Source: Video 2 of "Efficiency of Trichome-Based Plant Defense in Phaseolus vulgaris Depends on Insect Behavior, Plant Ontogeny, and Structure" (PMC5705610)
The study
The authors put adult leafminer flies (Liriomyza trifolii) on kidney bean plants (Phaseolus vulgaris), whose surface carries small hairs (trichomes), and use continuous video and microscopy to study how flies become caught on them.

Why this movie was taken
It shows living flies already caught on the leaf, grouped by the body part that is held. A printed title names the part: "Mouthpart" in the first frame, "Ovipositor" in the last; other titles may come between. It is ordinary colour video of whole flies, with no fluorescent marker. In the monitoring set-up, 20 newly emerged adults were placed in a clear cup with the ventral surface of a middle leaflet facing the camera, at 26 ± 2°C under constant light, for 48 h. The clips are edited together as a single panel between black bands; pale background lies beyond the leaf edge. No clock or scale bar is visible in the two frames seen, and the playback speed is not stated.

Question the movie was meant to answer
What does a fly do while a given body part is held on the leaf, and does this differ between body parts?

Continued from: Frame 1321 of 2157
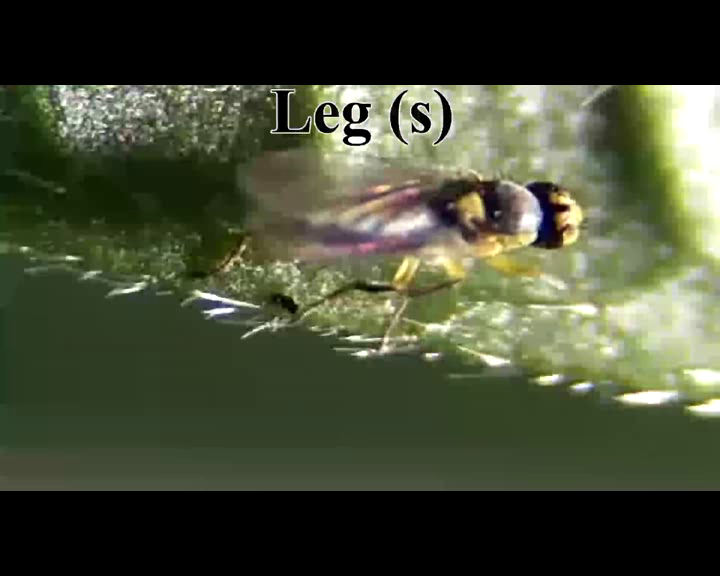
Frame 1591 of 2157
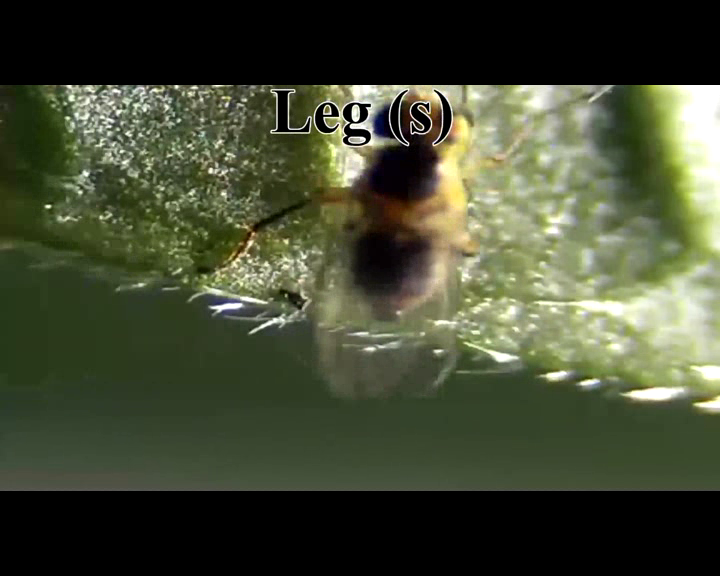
The second leg-held fly swings about one foot, which identifies the catch: the leg that trailed behind her wings, probably the left hind leg, keeps its tip just inside the leaf margin. Her head and body meanwhile turn roughly a quarter circle, from lying along the margin to facing into the blade. The dark lump among the marginal hairs stays behind with no leg joined to it, so it was probably debris and not the snagged tarsus I had considered.

Once turned, she straightens the held leg, bends it as her body comes closer, extends it again and ends with it bent. These look like repeated pulls and yields, with the leg joints supplying slack and her free legs probably the thrust. Her wings part, fold and part again, but sustained beating is not evident. As in the first leg case, the catch leaves her head free to move widely, unlike mouth capture. The foot does not release, and the gripping trichome remains unresolved.

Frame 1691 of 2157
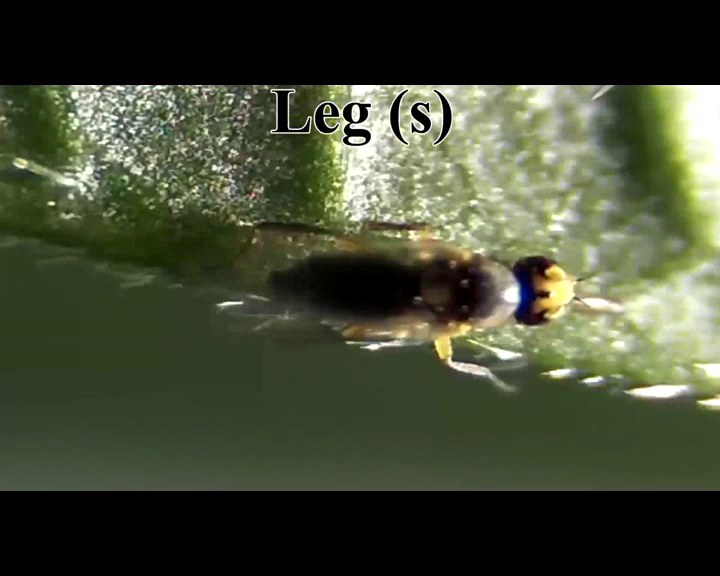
The second leg-held fly swings back through about a quarter turn, from facing into the blade to lying along the margin, then gives way to a braced pause. This reversal adds to the evidence for a hind-leg tether: the left hind leg stays extended behind her and its bend lies close to where it was before the turn, while her head sweeps through a wide arc. Its tip becomes faint and hard to follow, so the foot's hold is less certain than before.

After the turn she tips her head toward the leaf edge, then moves forward slightly and realigns with the margin. The left middle leg folds back alongside her, and a right leg reaches out over the marginal hairs; these probably steady her or find new footing. For the last third she is nearly still. That could be rest or a steady forward pull against the trailing leg, which the view from above cannot separate. She still has not left the site.

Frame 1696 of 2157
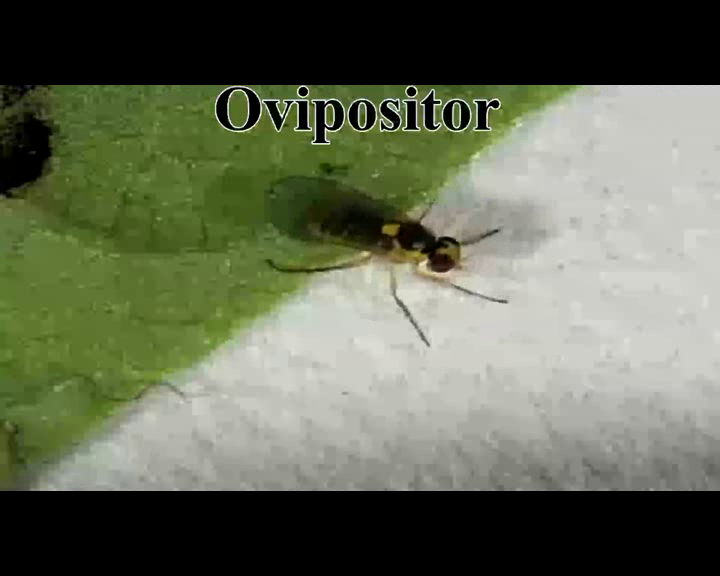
The movie turns to a fly held by her ovipositor, so this is a new case, necessarily a female, and the second leg-held fly was never seen to get free. A catch here reverses the mouthpart problem: the head and all six legs should be free, while the anchor lies at the organ she drives into the leaf to feed or lay eggs. Her abdomen lies over the blade and her head and forelegs project past the margin, as if she were walking off the leaf but held from behind. Her folded wings cover the abdomen tip, so the catch rests on the title.

Over these few frames her near middle leg straightens quickly from a bent pose and the opposite leg becomes less visible, while her thorax and head barely shift. That suits stepping or pushing without progress. Her soft, displaced shadow suggests the background lies below her, so some feet may be reaching into air with no foothold.

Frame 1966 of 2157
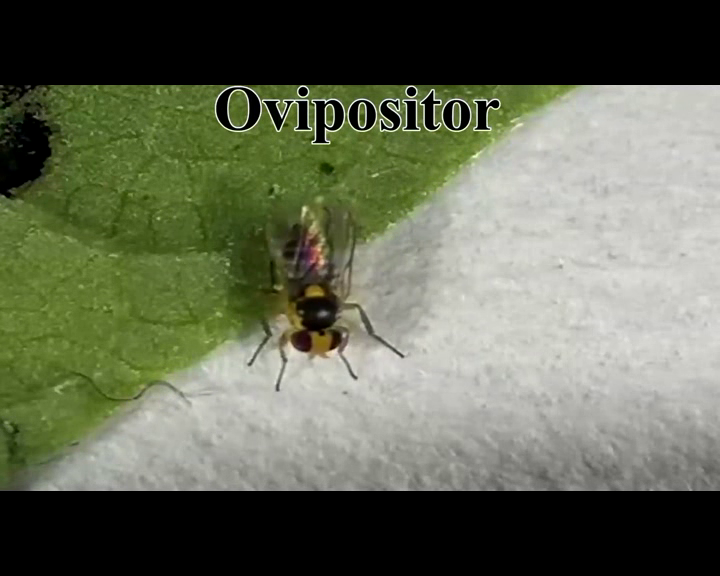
The fly swings about her rear, the reverse of the mouthpart cases, as expected if her ovipositor is the anchor. Most of the turn comes early, and smaller sideways shifts then bring the total to roughly a quarter turn. Her head sweeps a wide arc but stays out beyond the leaf edge throughout, slanting to one side of straight out at the start and to the other side at the end. The rear of her abdomen meanwhile stays in almost the same part of the blade, although the tip itself is too soft to make out.

Her legs keep changing stance, and a foreleg and both middle legs finish reaching forward. Her thorax comes in close to the anchored rear during the turn and moves out again late, as her wings, broadly overlapped, draw narrower and part. It does not get farther out than it was at the start. This probably reflects a flexible abdomen that shortens or tilts as she turns and is then pulled straighter, but a change in pitch alone would look similar. With much of her front beyond the leaf, some feet may lack purchase. She neither beats her wings in a sustained way nor gets free.

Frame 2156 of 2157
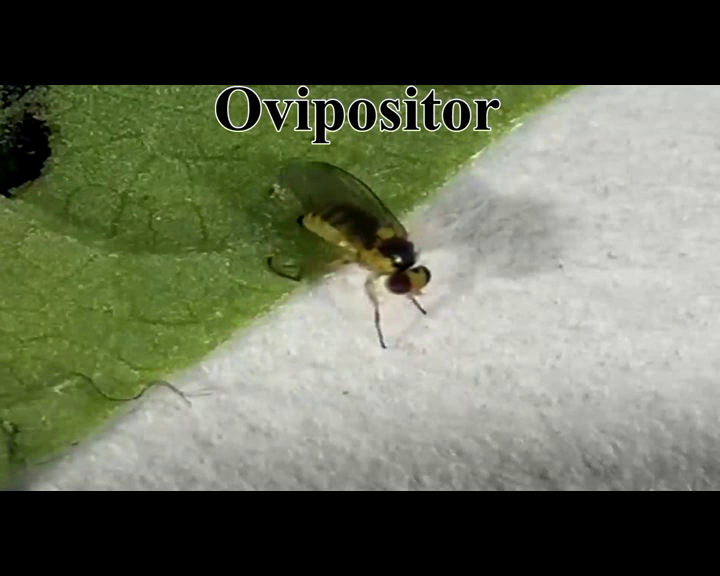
The ovipositor-held fly swings back about her anchored rear, reversing much of her earlier turn without getting free. After a short pause she sweeps her head toward her original heading past the leaf edge, slows almost to a halt, then makes a final turn and roll that exposes her right flank. Her dark abdominal tip, now visible and probably the oviscape, lies close to where her rear was before. This strengthens the pivot reading, although neither the ovipositor's contact nor a trichome can be resolved.

Her right middle leg, earlier stretched beyond the margin, draws back onto the blade during the second pause. In the final roll a right leg, fore or middle, reaches out past the margin again, while the dark rearward feet stay near the leaf surface. Holding on behind while pushing or feeling in front probably lets her twist the abdomen as well as pull.

Across the movie, the held part sets the pivot: mouth-held flies swing the abdomen, leg-held flies range widely around a jointed tether, and this fly swings her head. All alternate effort with pauses, but with so few flies, and no clear release shown, escape rates cannot be compared.

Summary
Bean trichomes can turn a leafminer's contact with the leaf into a tether. The feeding, walking or egg-laying organ becomes an anchor, and the rest of the body works against it. Times are frame numbers because the playback speed is unknown.

- Mouthparts: The first fly swings her abdomen about her head (1–266). The second, probably also female, turns, tips and seesaws between braced rests (271–981), with bursts near 336, 436–441, 671, 711 and 861. A pale lobe below her head, probably the proboscis tip, keeps its place through these efforts. Her hind feet largely keep their footholds, so her legs probably supply much of the force.
- Legs: One fly ranges around a fixed foot on a folding leg, then rears and lunges without losing it (986–1316). Another turns about a quarter circle around a trailing hind leg, then swings back and pauses (1321–1691).
- Ovipositor: The last fly sweeps her head around her anchored rear, then largely reverses the turn (1696–2156).

No clear release is shown. The titles identify the held parts, and the gripping trichomes are never resolved. In other work, hook-shaped bean trichomes catch the legs, ovipositors and mouthparts of this species [PMC12976177].

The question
The movie answers this partly. Held flies alternate bursts of turning, pulling or rocking with pauses, and the held part sets the pivot. Mouth-held flies keep the head in a small area while the abdomen swings or lifts (266, 336, 436, 711, 861). Leg-held flies move the whole body around a bending limb (1256, 1316, 1591, 1691). The ovipositor-held fly anchors her rear and swings her head (1966, 2156).

These differences follow mainly from where the tether lies, so they need not mean different escape programs. With two, two and one clips, edited and of unknown speed, the movie cannot compare struggle rates, exhaustion, escape or death.

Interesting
1. Effort comes in bouts. The second mouth-held fly rests with her legs braced, then heaves again (711–981). This could reflect muscle recovery or renewed sensory triggering by the tether. The pattern is clear in this fly; its cause is unknown. Timed, uncut recordings with a force sensor on the tether would test whether pauses hide steady pulling and whether bouts weaken.

2. A fly may be held at more than one point. The second mouth-held fly's visible hind feet hardly move from 271 to 981, even as her body turns. They may be footholds she chooses, or they may be snagged too: in a later study of 570 trapped flies of this species, 21.0% were held by legs and proboscis and 18.2% by legs and ovipositor [PMC12976177]. Confidence is low. Close-up video of the feet, or checking each foot by electron microscopy afterwards, would settle it.

3. Struggling seems to rely on legs more than flight. Wings spread and sweep, but sustained beating is not evident. In other flies, foot contact suppresses flight, so footholds might favor leg effort. Confidence is low to moderate, as frame sampling could miss wingbeats. High-speed video of tethered flies with and without foot contact would test this.

